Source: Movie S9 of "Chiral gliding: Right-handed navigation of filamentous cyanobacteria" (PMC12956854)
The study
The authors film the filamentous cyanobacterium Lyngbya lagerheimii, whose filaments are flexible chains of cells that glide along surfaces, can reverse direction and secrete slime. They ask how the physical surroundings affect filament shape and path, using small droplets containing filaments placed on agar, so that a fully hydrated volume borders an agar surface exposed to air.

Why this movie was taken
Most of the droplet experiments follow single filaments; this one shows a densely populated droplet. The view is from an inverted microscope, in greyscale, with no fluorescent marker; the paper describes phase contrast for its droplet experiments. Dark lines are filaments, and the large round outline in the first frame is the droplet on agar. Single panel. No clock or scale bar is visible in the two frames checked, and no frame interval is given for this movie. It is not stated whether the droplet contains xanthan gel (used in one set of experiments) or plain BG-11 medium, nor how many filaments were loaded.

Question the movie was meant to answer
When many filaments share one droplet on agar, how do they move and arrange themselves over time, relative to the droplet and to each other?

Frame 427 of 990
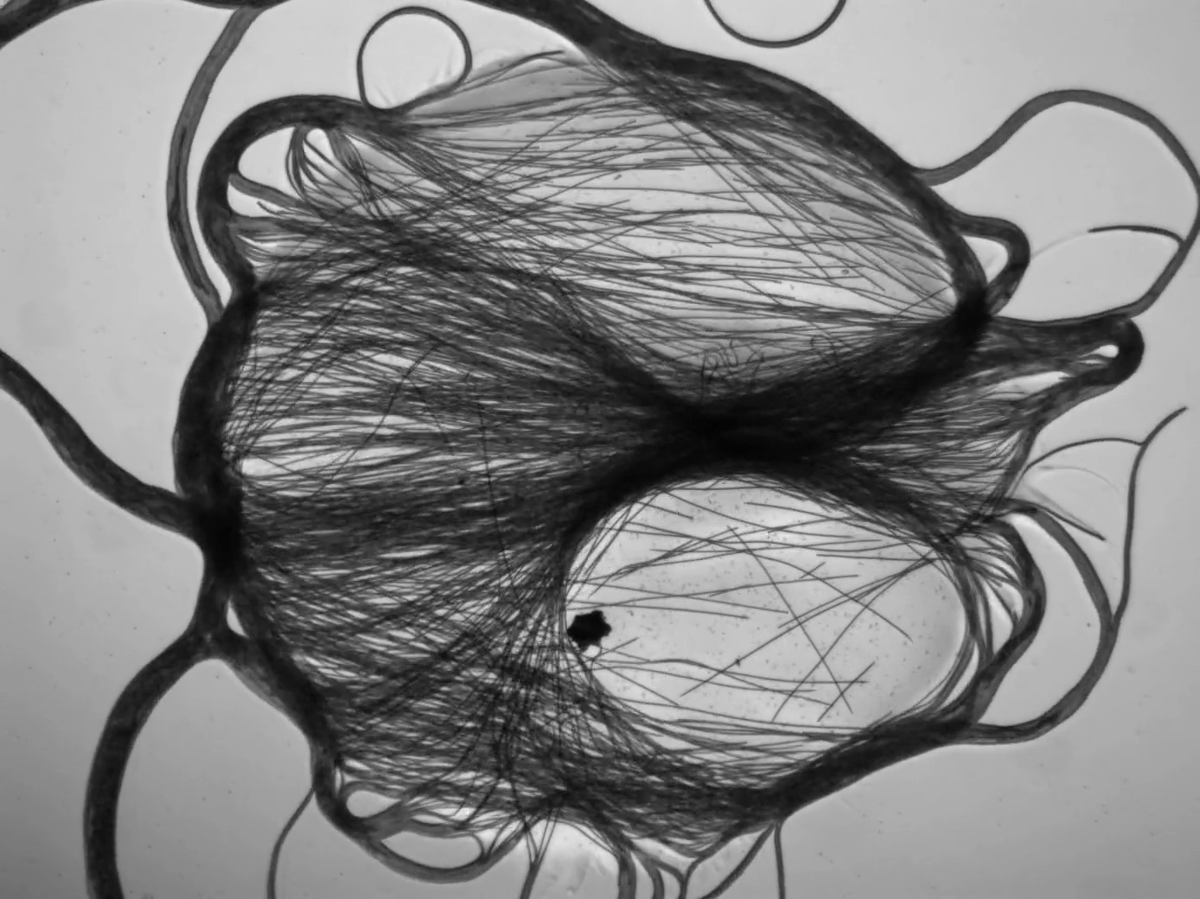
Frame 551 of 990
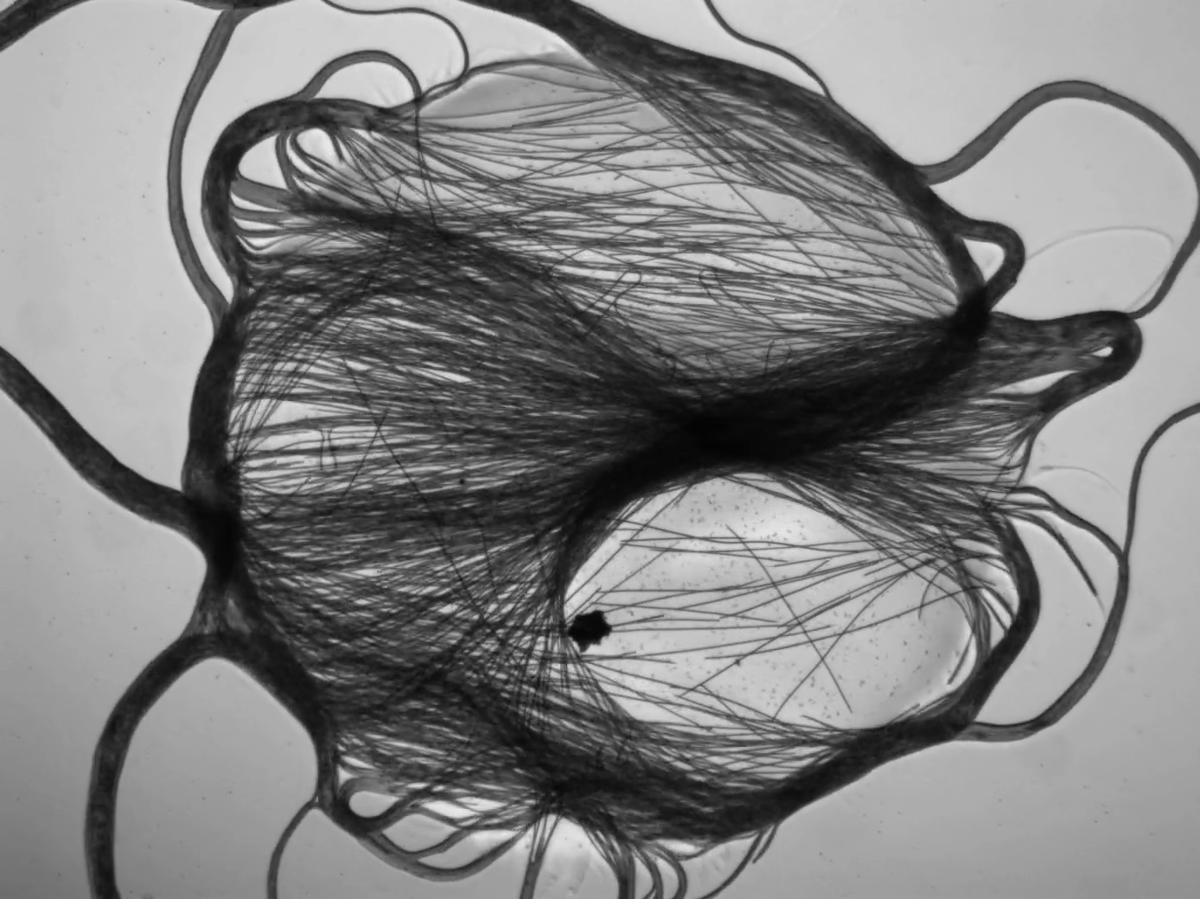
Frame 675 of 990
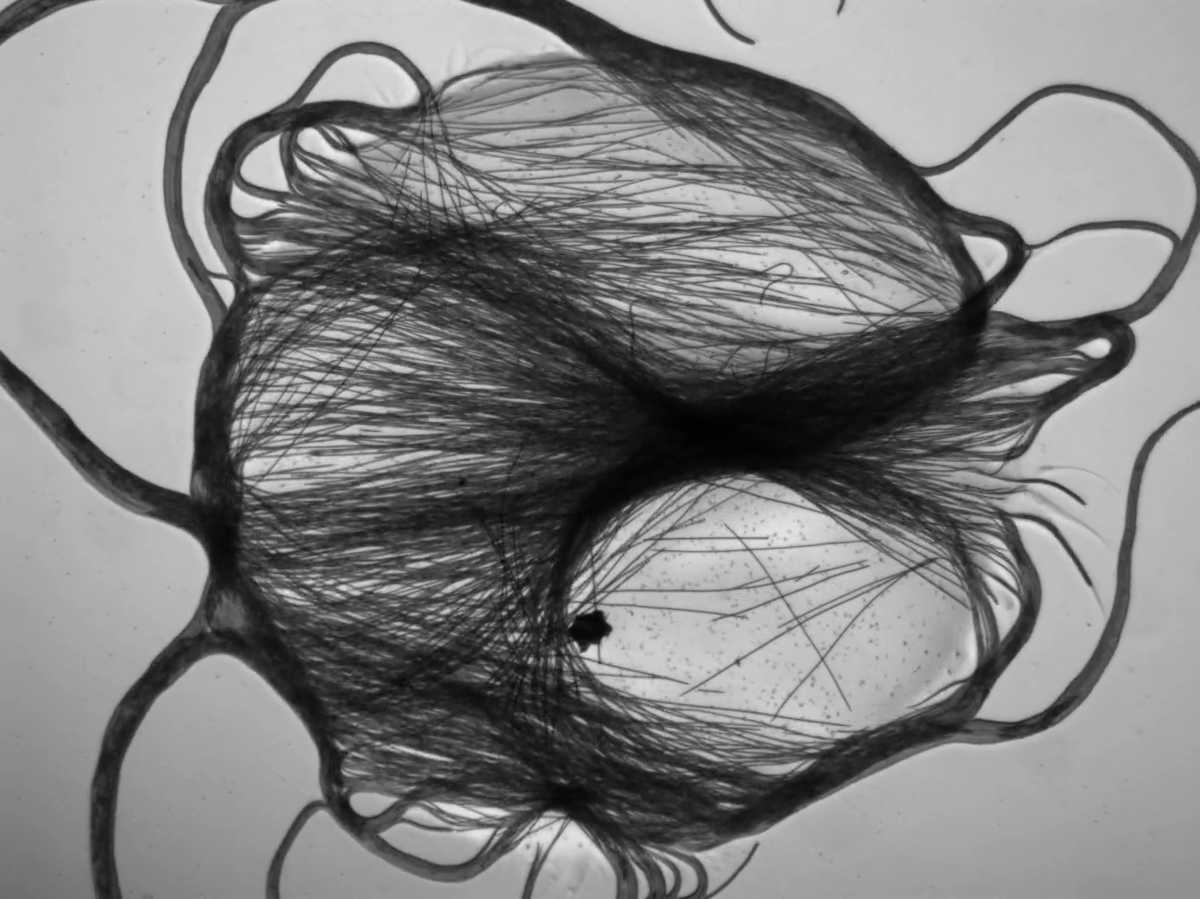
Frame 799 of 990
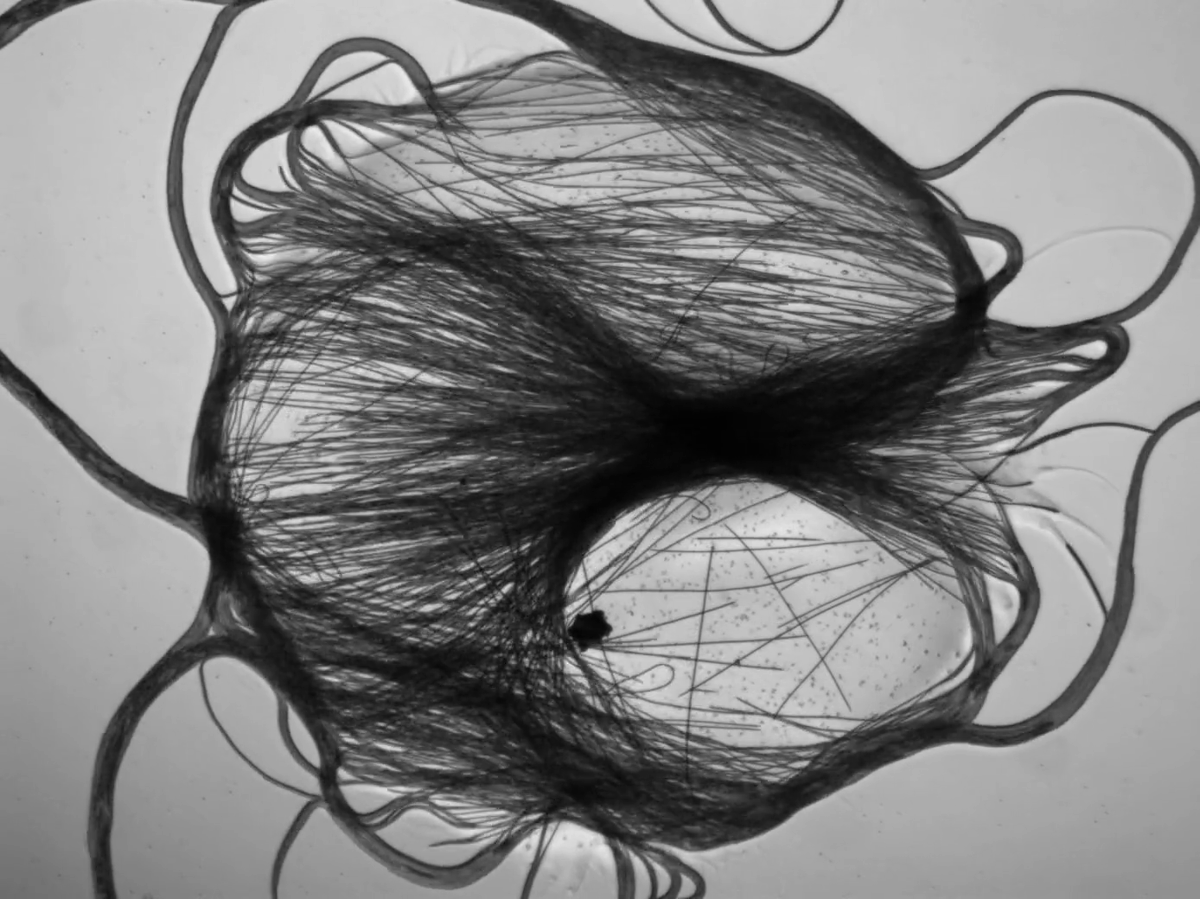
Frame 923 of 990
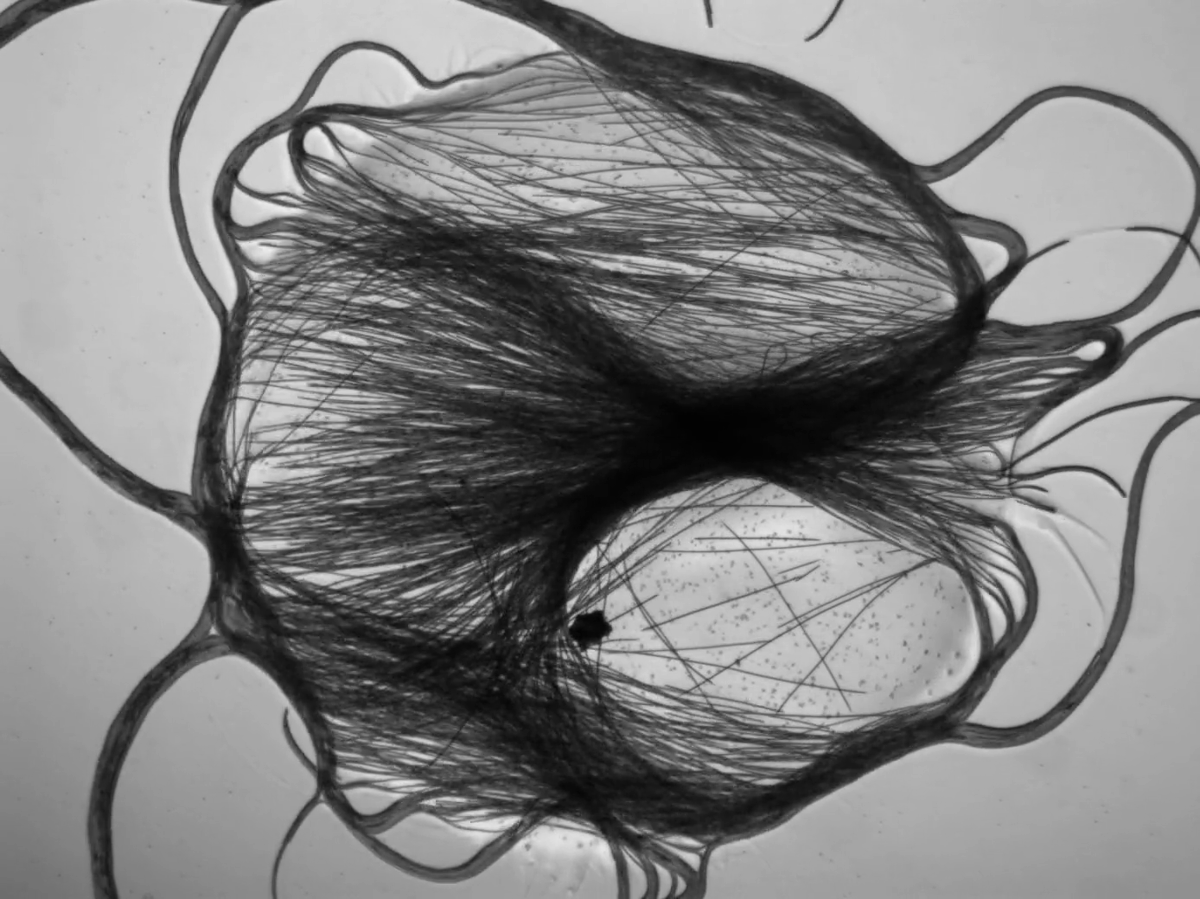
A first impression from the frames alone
Free ends repeatedly splay into separate tips on agar, where capillarity and slime should zip them together. Seen: at one rim site, several short tips spread apart like a whisk around frames 424-480, again around 675-763 and again around 876-960, while nearby continuous bands stay tightly joined. Inference: if capillary or slime adhesion alone held bands together, free ends leaving one spot should merge. Bundling may need a connected, taut strand or parallel gliding, and a free leading end with its own turning and reversal may peel away. That would make cohesion dynamic rather than purely adhesive.

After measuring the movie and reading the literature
Separate tips often re-travel old lanes
The fan of separate tips at the droplet rim does not look like a bundle fraying: most filaments that crossed this patch of agar ran at least partly along faint lines left where thick filament bands had been, as the paper already reports for single filaments.

What cannot be settled comes first: the movie has no slime stain and no non-motile filaments, so why filaments take these paths is untested, and a fixed exit geometry at the rim remains possible.

In this dense droplet, filaments glide out on to agar, bend right and form arched bands. The first reader saw tips standing apart at one rim site and proposed that free ends peel where adhesion should zip them.

The tips are real. Free ends are nearly absent in frames 200-400 (0.04 per frame) and then present almost continuously at 0.4 to 1.0 per frame, not in three bouts. Some are trailing ends. Single filaments drew arcs here in frames 7-35; these thickened to bands, which later thinned and left faint lines.

Do later tips use those lines? With a lane mask built only from earlier frames, 21 of 29 excursions overlapped a lane by at least a quarter, against 10 of 216 shifted placements; at half overlap it was 10 of 29 against 2 of 216. Eight of 29 were mostly off lane. An earlier, broader mask covering 55% of the area did not separate real from shifted paths (33 of 44 against 47-88%), and an earlier 67% figure used later frames. The narrow-mask result held at three thresholds but was chosen after the broad one failed. One other site, the upper-right loop, also refilled on its old line.

Does end status decide merging? Cases are few and mixed. One pair of free tips joined (947-951). One pair of strands sharing an outer junction kept a gap of about 7-10 px (939-959). One connected pair only 1 px apart merged locally (447-455). Distance fits all three; free versus connected does not. Typical free ends are 46 px apart against strands 5-6 px thick. That menisci do not touch is inference.

I conclude that the fan is mostly separate filaments leaving one at a time and often re-travelling earlier lanes, about 75% likely. Trace following, leaving and switching are reported and modelled in the source paper for sparse filaments; its supplement shows this droplet without mentioning emptied lanes. Track confinement is also known in Fluctiforma and Phormidium. What is left is a modest dense-population case at one main site. Wiping one empty lane and watching whether tips still take it would separate lane memory from exit geometry.

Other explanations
1. First reader's active peeling / cohesion depending on connected ends (about 7%): for, single ends leave and reverse, and one close connected pair zipped locally (447-455); against, no contact-then-separation seen, one free-tip merge, one connected pair that held its gap. Cases are too few to exclude it.
2. Tips too far apart to touch (about 70% as the reason they do not merge; compatible with the best explanation): median 46 px against 5-6 px strands, and the pair that merged was 1 px apart. Menisci are not resolved.
3. Fixed rim exits plus intrinsic right turning, no lane memory (about 15%): for, arcs bend right and fresh arcs occur; against, overlap with narrow earlier lines far above shifted controls. Shifts move paths off the rim exits too, so they do not separate this rival cleanly.
4. Splice, drift or threshold artefact (under 2%): tips plain in raw frames, speck fixed.

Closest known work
Nearest: PMC12956854 (source, opened): same species and setup, single filaments follow and leave slime traces, plus a model with lasting slime; what is left is lane reuse after thick bands thin out in the dense droplet.
PMC12286601 (opened, passages): Fluctiforma under agar mostly confined to phase-visible tracks, reversing at their ends; single filaments.
PMC4284469 (opened, passages): Phormidium on agar, a sheath once formed guides back-and-forth motion along one trail.
PMC10581220 (opened, passages): Leptolyngbya trails shown by India ink; cites follow-up motion by slime or groove in Pseudanabaena.
PMC4206854 (opened, passages): simulated streams form with little or no cohesion.
PMC11578882 (opened, passages): bundles and networks from aligning interactions.
PMC4881031 (search result only, not opened): Myxococcus trail networks.

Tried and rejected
Peeling: no contact-then-separation in the sequences viewed, with every other frame missing. Three bouts: replaced by near-continuous activity. 'Ever visited' memory test: near ceiling. Lane mask from all frames: not causal. Broad causal mask: did not discriminate; replaced by a narrow ridge mask, tried at three thresholds with similar result: 23, 21 and 18 of 29 at 25% overlap. The narrow mask was chosen after the broad one failed. Tip speed on and off lane: too few clean fronts, no claim. Time in minutes: no clock in the movie, not used.

